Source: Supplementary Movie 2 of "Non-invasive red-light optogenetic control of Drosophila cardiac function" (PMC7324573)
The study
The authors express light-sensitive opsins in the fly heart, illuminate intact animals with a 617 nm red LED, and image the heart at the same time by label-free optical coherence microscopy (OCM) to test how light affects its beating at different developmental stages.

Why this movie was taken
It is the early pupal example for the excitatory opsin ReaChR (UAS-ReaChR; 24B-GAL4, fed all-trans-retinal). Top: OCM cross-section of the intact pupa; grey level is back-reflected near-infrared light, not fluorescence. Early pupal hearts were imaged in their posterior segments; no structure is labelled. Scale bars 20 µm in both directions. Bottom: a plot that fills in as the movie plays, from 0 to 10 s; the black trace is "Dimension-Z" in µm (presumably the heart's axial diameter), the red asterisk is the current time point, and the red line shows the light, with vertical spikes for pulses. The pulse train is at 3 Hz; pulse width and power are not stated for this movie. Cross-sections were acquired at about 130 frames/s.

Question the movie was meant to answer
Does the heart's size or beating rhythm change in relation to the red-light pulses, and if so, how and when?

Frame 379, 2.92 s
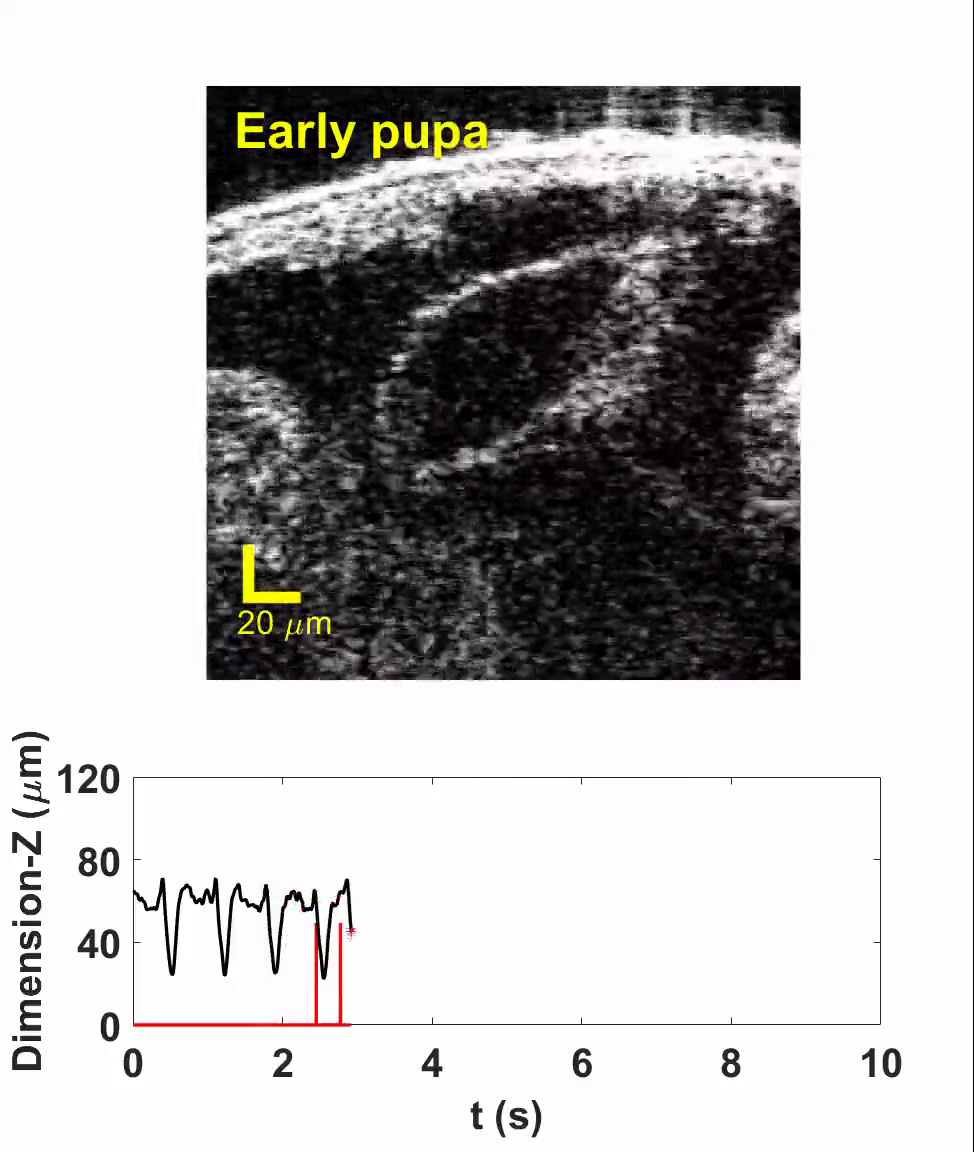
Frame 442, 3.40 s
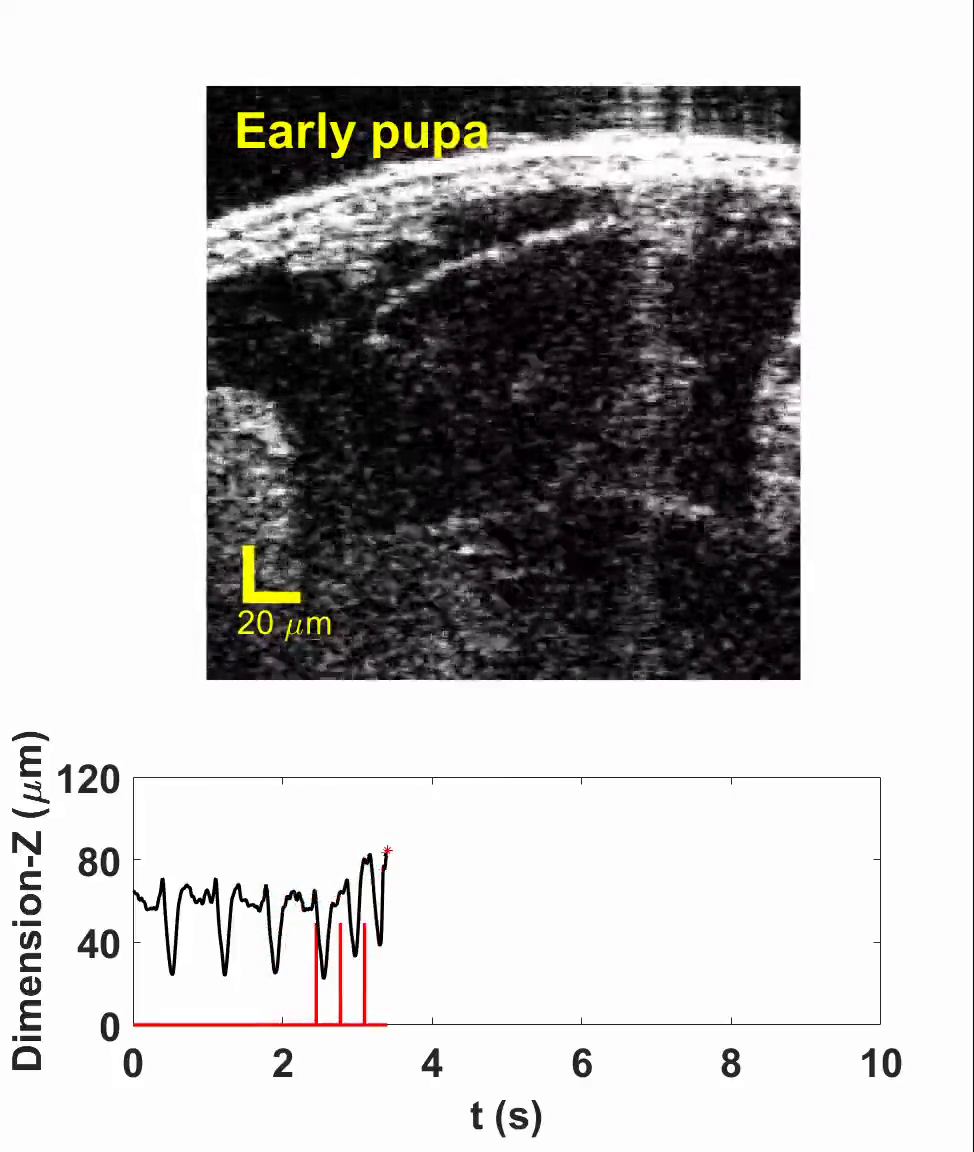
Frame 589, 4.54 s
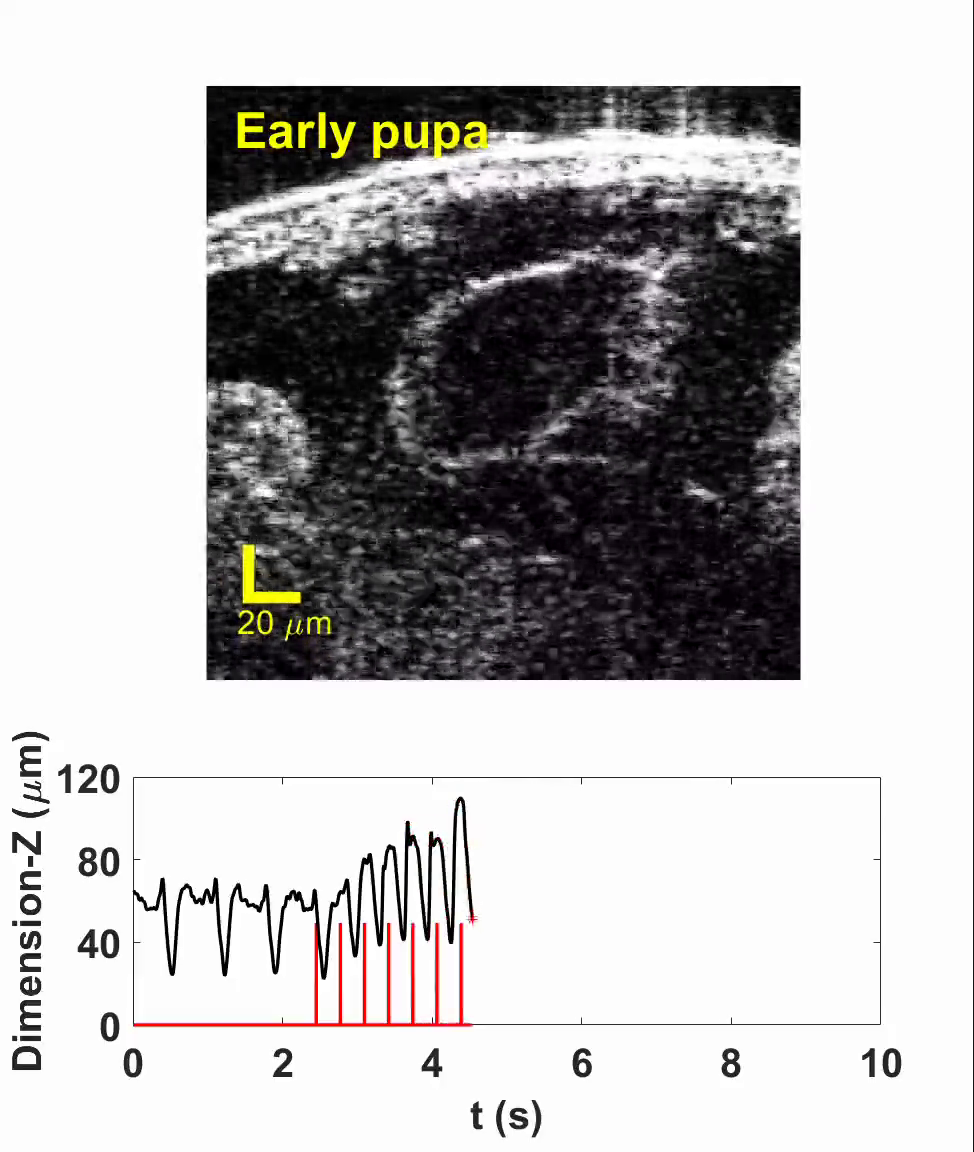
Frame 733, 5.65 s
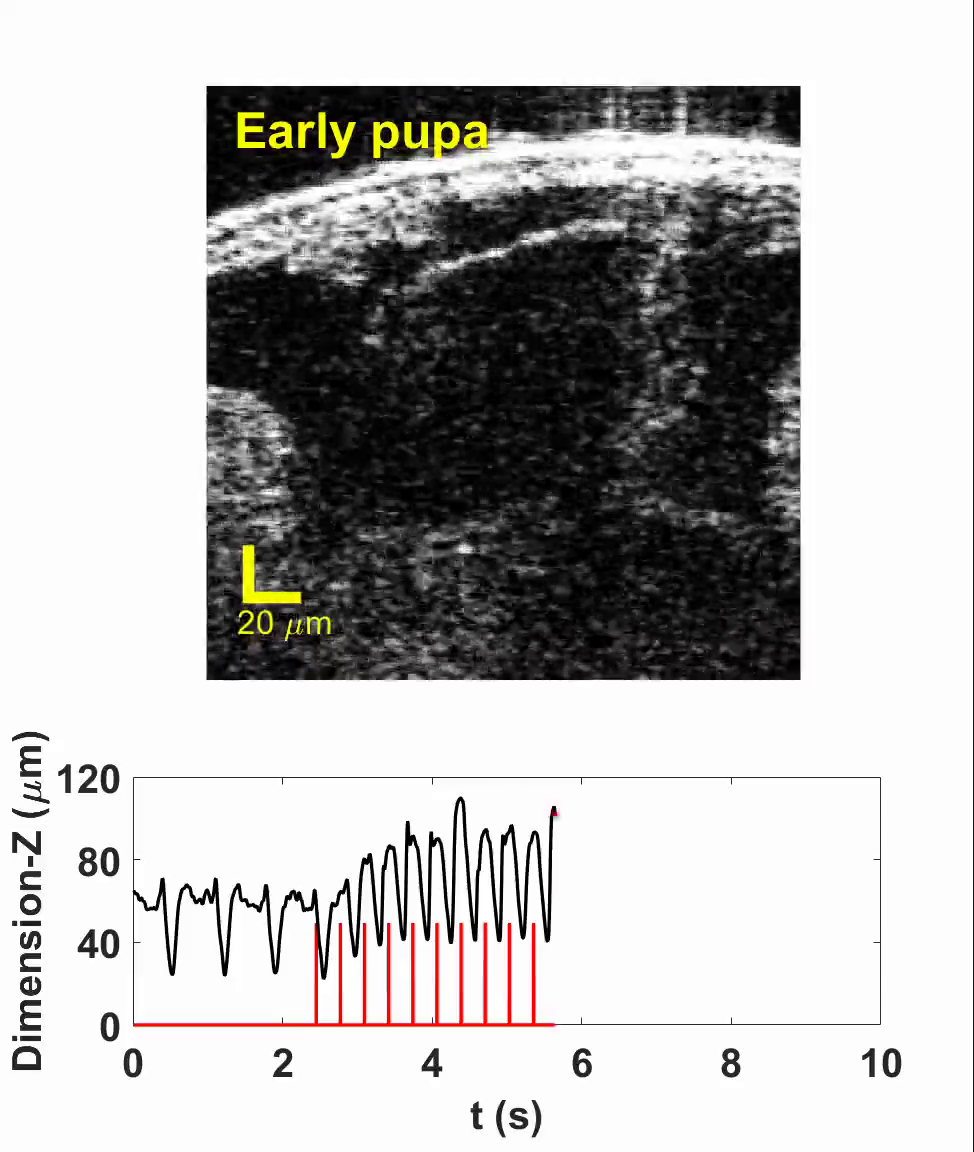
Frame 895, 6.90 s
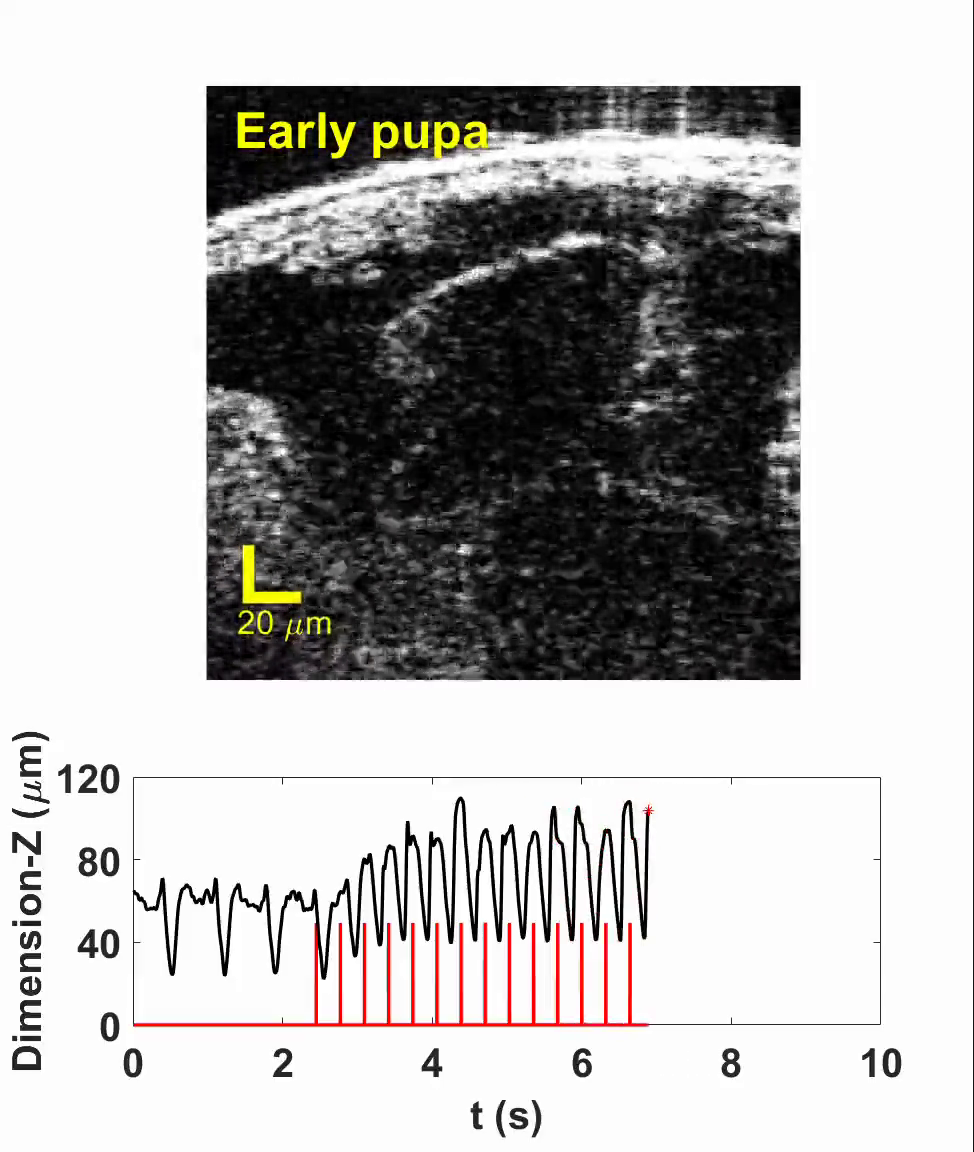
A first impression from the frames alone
Heart follows each pulse while surrounding tissue takes up a sustained shift, as if two tissues respond to the same light on different time scales. Seen: cardiac closures follow each pulse from 2.78 s. Over the same pulses the fat body slides outward, the granular mass leaves the section and a deep layer appears; this builds over about four or five pulses, holds, and reverses after the last pulse. Recovery looks staged: the deep layer is leaving by about 7.9 s, the granular and rounded masses are back by 7.99 s, and the fat body returns later, by about 8.68 s. Knowledge: 24B-GAL4 is a broad mesoderm and muscle driver. Inference: body-wall or visceral muscle may summate 3 Hz pulses into a tonic contraction while the heart twitches one-to-one. The enlargement would then be partly extracardiac.

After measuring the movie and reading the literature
Light pulses also shift the fly's body wall
In this fly pupa, red light meant to pace the heart also makes the body wall jump at the first flash, while nearby fat slides away and stays displaced until the flashes stop, so the heart's apparent enlargement may partly reflect movement of the body.

What could not be tested comes first. No movie separates heart from body muscle, no wild-type movie exists, and one imaging plane cannot follow motion along the body. The cause below is inferred.

The observation stands in this one animal. While the heart closes with each pulse, the right fat-body edge moves about 47 pixels, roughly 16 um, outward and returns after the light. The granular mass leaves the section and a deep reflector bobs with each beat. Recovery is staged: granular mass by about 8.05 s, fat body by about 8.7 s.

The interpretation is half right. Speckle texture of the body wall, which changes when tissue moves, steps once, 80-100 ms after the first pulse and during heart closure. The step is five times any pre-light change, three spontaneous beats included. It holds until about 0.1 s after the last pulse. So the wall does not build up over four or five pulses. The right fat edge and relaxed heart size do, with time constants near 0.6 s, and they rise together (r = 0.95); the left fat mass moves faster.

The same test on six recordings gives a wall step in 3 of 4 ReaChR animals (early pupa, larva, adult) and in 0 of 2 NpHR animals. Several results go against a simple muscle account. ReaChR late pupa enlarges its heart with no wall step. NpHR larva, whose light stops the heart, shows a fast flank shift as large as that of ReaChR larva. In the main movie only the left wall passes the stricter test; the right is swamped by heartbeats. The larval step is small, the NpHR early pupa was drifting already, and six animals of different stages are no statistical contrast.

The likeliest account is that 24B-GAL4, a broad muscle driver, lets the 2.2 mm light spot contract body muscle directly, with hemolymph redistribution and a shifted section contributing to measured size. Heart-only versus body-muscle-only expression, with volume imaging, would decide.

All five source figures were viewed. Fig. 2b plots the shift in 3 of 3 ReaChR trains and 0 of 3 wild-type trains, without comment; the text treats rate and calls expression cardiac. Optogenetic body-wall contraction in larvae is known through motor neurons (PMC9425970). What remains is a caution about diameters measured during pacing; the pacing-rate result is untouched.

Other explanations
1. Hemolymph redistribution or altered heart filling displaces tissue (about 25% as sole cause; likely contributor). For: fat edge follows relaxed heart size, r = 0.95; fat moves about 7 px with spontaneous beats; stopping the heart in NpHR larva also shifts the flanks, and late pupa enlarges with a still wall. Against: the wall steps during the first closure, before enlargement.

2. Section shift: the body slides along its axis and a wider part of the heart is imaged (about 40% as contributor to the size change; a consequence of the best explanation, not exclusive with it). For: granular mass disappears, deep layer appears, closed size rises with relaxed size, compensation in the plane restores only part of the speckle. Against: nothing decisive; untestable in one plane.

3. Startle or sensory response (about 12%). For: rapid onset, strongest in adult. Against: wild-type M-mode lacks it, but that is one animal per stage in the figure and controls ate normal food without retinal.

4. Optical or display artefact (under 5%). Against: persists between flashes; late-pupa wall stays at 0.95 under its own train.

5. LED heating (under 5%). Against: 80-100 ms onset, abrupt step.

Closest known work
PMC7324573 (source; opened, read): nearest. Its Fig. 2b already plots the sustained shift. Left as new: the wall step at pulse 1, its timing relative to heart closure, and the slower fat and heart course.

PMC9425970 (opened, passages): same - red light makes body-wall muscles of intact Drosophila larvae contract together, with a beating heart noted. Differs - CsChrimson in motor neurons (OK6-Gal4), not muscle opsin with 24B; no heart-size imaging; no pacing confound. (My earlier wording implied a muscle opsin; that was wrong.)

PMC4758921 (opened, passages): same driver, 24B-Gal4 > ChR2.XXL, light raises larval heart rate. Differs - slit, pinned, gutted larvae, so body shift in an intact animal is not tested.

PMC6789470 and PMC10710430: search openings only, not opened.

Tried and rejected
Left fat edge by threshold: too noisy. Deep-line contrast: noisy, so its timing rests on the kymograph. First wall detection was misled by the on-screen label and redone. A first call on in-plane registration failed and was rerun. Pulse-locked wall ripple (0.40 vs 0.48) coincides with heart closure, so it is not claimed as a muscle twitch. First closure at 2.55 s is not evidence of pacing: the heart wall moved at 2.43 s and a spontaneous beat was due. Rejected: pulse-by-pulse summation for the wall; a fat-body course wholly separate from heart size. Flank displacement as a marker of muscle contraction was rejected because NpHR larva shows it too.

